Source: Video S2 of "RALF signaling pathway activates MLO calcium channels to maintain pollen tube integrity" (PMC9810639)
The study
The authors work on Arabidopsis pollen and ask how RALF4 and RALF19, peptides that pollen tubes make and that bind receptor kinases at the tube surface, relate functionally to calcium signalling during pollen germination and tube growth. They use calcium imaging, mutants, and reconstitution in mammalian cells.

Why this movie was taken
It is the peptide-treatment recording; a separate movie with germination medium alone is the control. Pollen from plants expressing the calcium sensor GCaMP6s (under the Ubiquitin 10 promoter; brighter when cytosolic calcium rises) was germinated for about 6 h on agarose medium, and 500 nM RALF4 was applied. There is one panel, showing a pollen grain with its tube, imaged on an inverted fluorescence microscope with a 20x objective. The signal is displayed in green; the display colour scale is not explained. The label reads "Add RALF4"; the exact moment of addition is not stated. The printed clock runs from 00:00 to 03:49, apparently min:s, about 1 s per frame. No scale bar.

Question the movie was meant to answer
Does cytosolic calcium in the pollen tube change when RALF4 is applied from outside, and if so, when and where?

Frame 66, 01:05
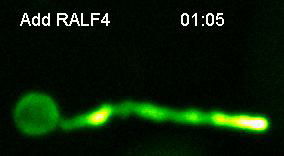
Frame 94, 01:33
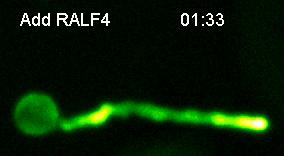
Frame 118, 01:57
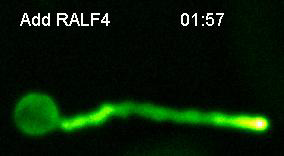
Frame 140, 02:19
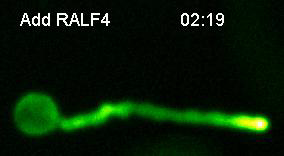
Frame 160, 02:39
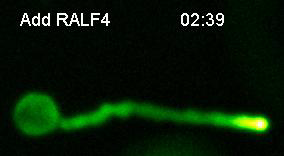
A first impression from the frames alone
High-calcium cytosol stops at a sharp edge at the kink for about a minute, then fills the next stretch and stops at a second edge. Seen: from about 01:05 the basal GCaMP6s patch ends abruptly at the kink. It spreads freely toward the grain, but the edge holds until about 01:57. Between about 02:04 and 02:19 the next stretch fills as a block with its own fairly sharp front at the crest. That front stalls, and the block stays faintly distinguishable until late in the movie. Established: free or buffered diffusion should blur such edges within seconds to tens of seconds over one or two tube widths. Inference: the shank may be divided into compartments by a vacuole, partial callose plug or organelle, and the barrier leaks or moves. Alternatively, local entry switches on segment by segment, or the stretch that responded earlier at the crest is refractory and stops the late spread. The notes revised the first edge as not fixed, but did not treat the stepwise fill and stall as one pattern.

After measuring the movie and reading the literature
New calcium rise at a pollen-tube kink
In the one peptide-treated pollen tube filmed, a high-calcium patch seems to stop at a kink for about 50 seconds and then jump forward, but the jump is better explained by a second, local calcium rise at the kink than by a leaking wall, and about half of the later 'second edge' is a fixed brightness step present from the start.

Untested first: this is one tube and one fill event; there is no second RALF-treated movie, no calcium-insensitive reporter and no callose or vacuole marker. Cause and mechanism stay open.

The first reader saw high calcium near the grain stop at a kink, hold for about a minute, fill the next stretch and stop again, and suggested compartments or a refractory zone. The first edge and the fill are real; the second edge is about half calcium and half fixed pattern.

A kymograph shows a patch igniting at s≈40 near frame 36 and spreading both ways, its tipward edge resting at the kink from frame 67 to about 119 while its contrast falls from 4.4 to 2.0. It looks suddenly crisp at 01:05 because the focus was reset, and a dim baseline stripe sharpens it. Beyond it, signal was rising all along, and uniform slow spread with removal fits with R2 0.99. Adding a restriction at the kink does improve the fit slightly in both scalings, so a mild one is not excluded; a strong one would have been detected.

At frame 116 signal rises at the kink itself and spreads with decreasing speed to the crest. If a wall had opened, the patch behind should lose what the next stretch gains. It does not: downstream gains 1583 units above trend while upstream is 48 below, and in 10 of 10 scalings the upstream shortfall is at most about 8% of the gain. A brief source at the kink fits far better than none in 4 of 4 scalings, though with more free parameters. Focus is blurriest near this moment but drifts smoothly, and grain, tip and distal shank do not step.

The crest edge coincides with a brightness step present before the response and at the end (0.28 and 0.31 log units, of 0.57 at frame 145). In F/F0 the fill fades smoothly there.

My reading: a second local calcium rise beside a fading one. A wider picture of many stationary sites is weaker: 12 shank onsets survive exclusion of the refocus, but the same detector finds 3 weak ones in the medium control, and only two in the RALF4 tube are far above those.

The paper reports a sharp increase and plots the tip maximum; Fig. 1a stills show bright regions ending in the shank, uncommented. A ratiometric RALF4 study found the opposite at the tip; self-incompatibility raises shank calcium more slowly. What is left as new is the separate local rise and its slow spread, in one tube.

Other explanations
(1) Partial restriction at the kink (callose, vacuole, organelle) contributing to the first edge: 20%; as the cause of the fill, 7%. For: the edge holds about 50 s; adding a barrier improves the fit in 2 of 2 scalings (linear R2 0.971 to 0.981, Db 1.0 vs D 2.6; Hill 0.990 to 0.995, Db 2.7 vs D 4.4), though with one extra parameter. Col-0 plugs form near 50 um from the grain within hours. Against: the fitted restriction is mild, while the same fit recovers true synthetic barriers of 0.2-0.3; calcium rose beyond it throughout; no upstream loss matches the fill.
(2) Refractory crest stopping the late spread: 12%. For: the crest responded first (fr 12-40), and about half of the second step is not baseline. Against: the stop coincides with a fixed brightness step and F/F0 fades smoothly across it.
(3) Focus or display artefact: refocus at fr 64-67 explains the sudden crispness. Focus reaches its blurriest near fr 116, which counts against me, but drifts smoothly and no other region steps then; 5% for the fill.
(4) Moving cytoplasm or an organelle carrying sensor: 8%. F0 features persist to the end and upstream does not lose signal, but no calcium-insensitive reporter exists.

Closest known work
Nearest by subject, opened (passages): PMC11591785. 250 nM synthetic RALF4 with ratiometric YC3.60: apical calcium falls, subapical does not, growth halts. Same peptide and cell; opposite tip sign; no basal patches or held edges in the passages read. It notes the source paper did not monitor growth and calcium over time.
Nearest by phenomenon, opened (passages): PMC7178406. Papaver self-incompatibility in Arabidopsis pollen: apical gradient lost within 1 min, shank calcium rises at about 10-13 min. Same: a shank calcium rise in a pollen tube. Differs: slower, extends from the tip, no separate local rises described.
PMC9810639 (source, opened): tip rise only. PMC3502330 and PMC8062503 (opened): early callose plugs near the grain; relevant to the barrier rival only. PMC4300085 and PMC6045568 (search abstracts only): abortive or local calcium events in animal-cell models.
Left as new: in one RALF4-treated tube, a second local rise beside a fading patch in the basal shank, with little spread. My search covered open-access titles and abstracts only.

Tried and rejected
Barrier release as cause of the fill: rejected by mass balance in 10 of 10 scalings. Two stalled fronts as one pattern: rejected, since about half the second step is baseline. Barrier at the first edge: not fully rejected; 2 of 2 fits improve slightly with one. Kink as unique: rejected; 12 gradient maxima occur along the tube in fr 67-115, and s=3 (0.094) exceeds the kink (0.083). Artefacts: no identical consecutive frames; refocus at fr 64-67; slow focus drift with blurriest point near fr 116; non-linear colour table and green saturation. Onsets in fr 60-69 excluded as refocus; weak peaks of 0.08-0.10 also occur in the control, so small onsets are not counted as evidence.

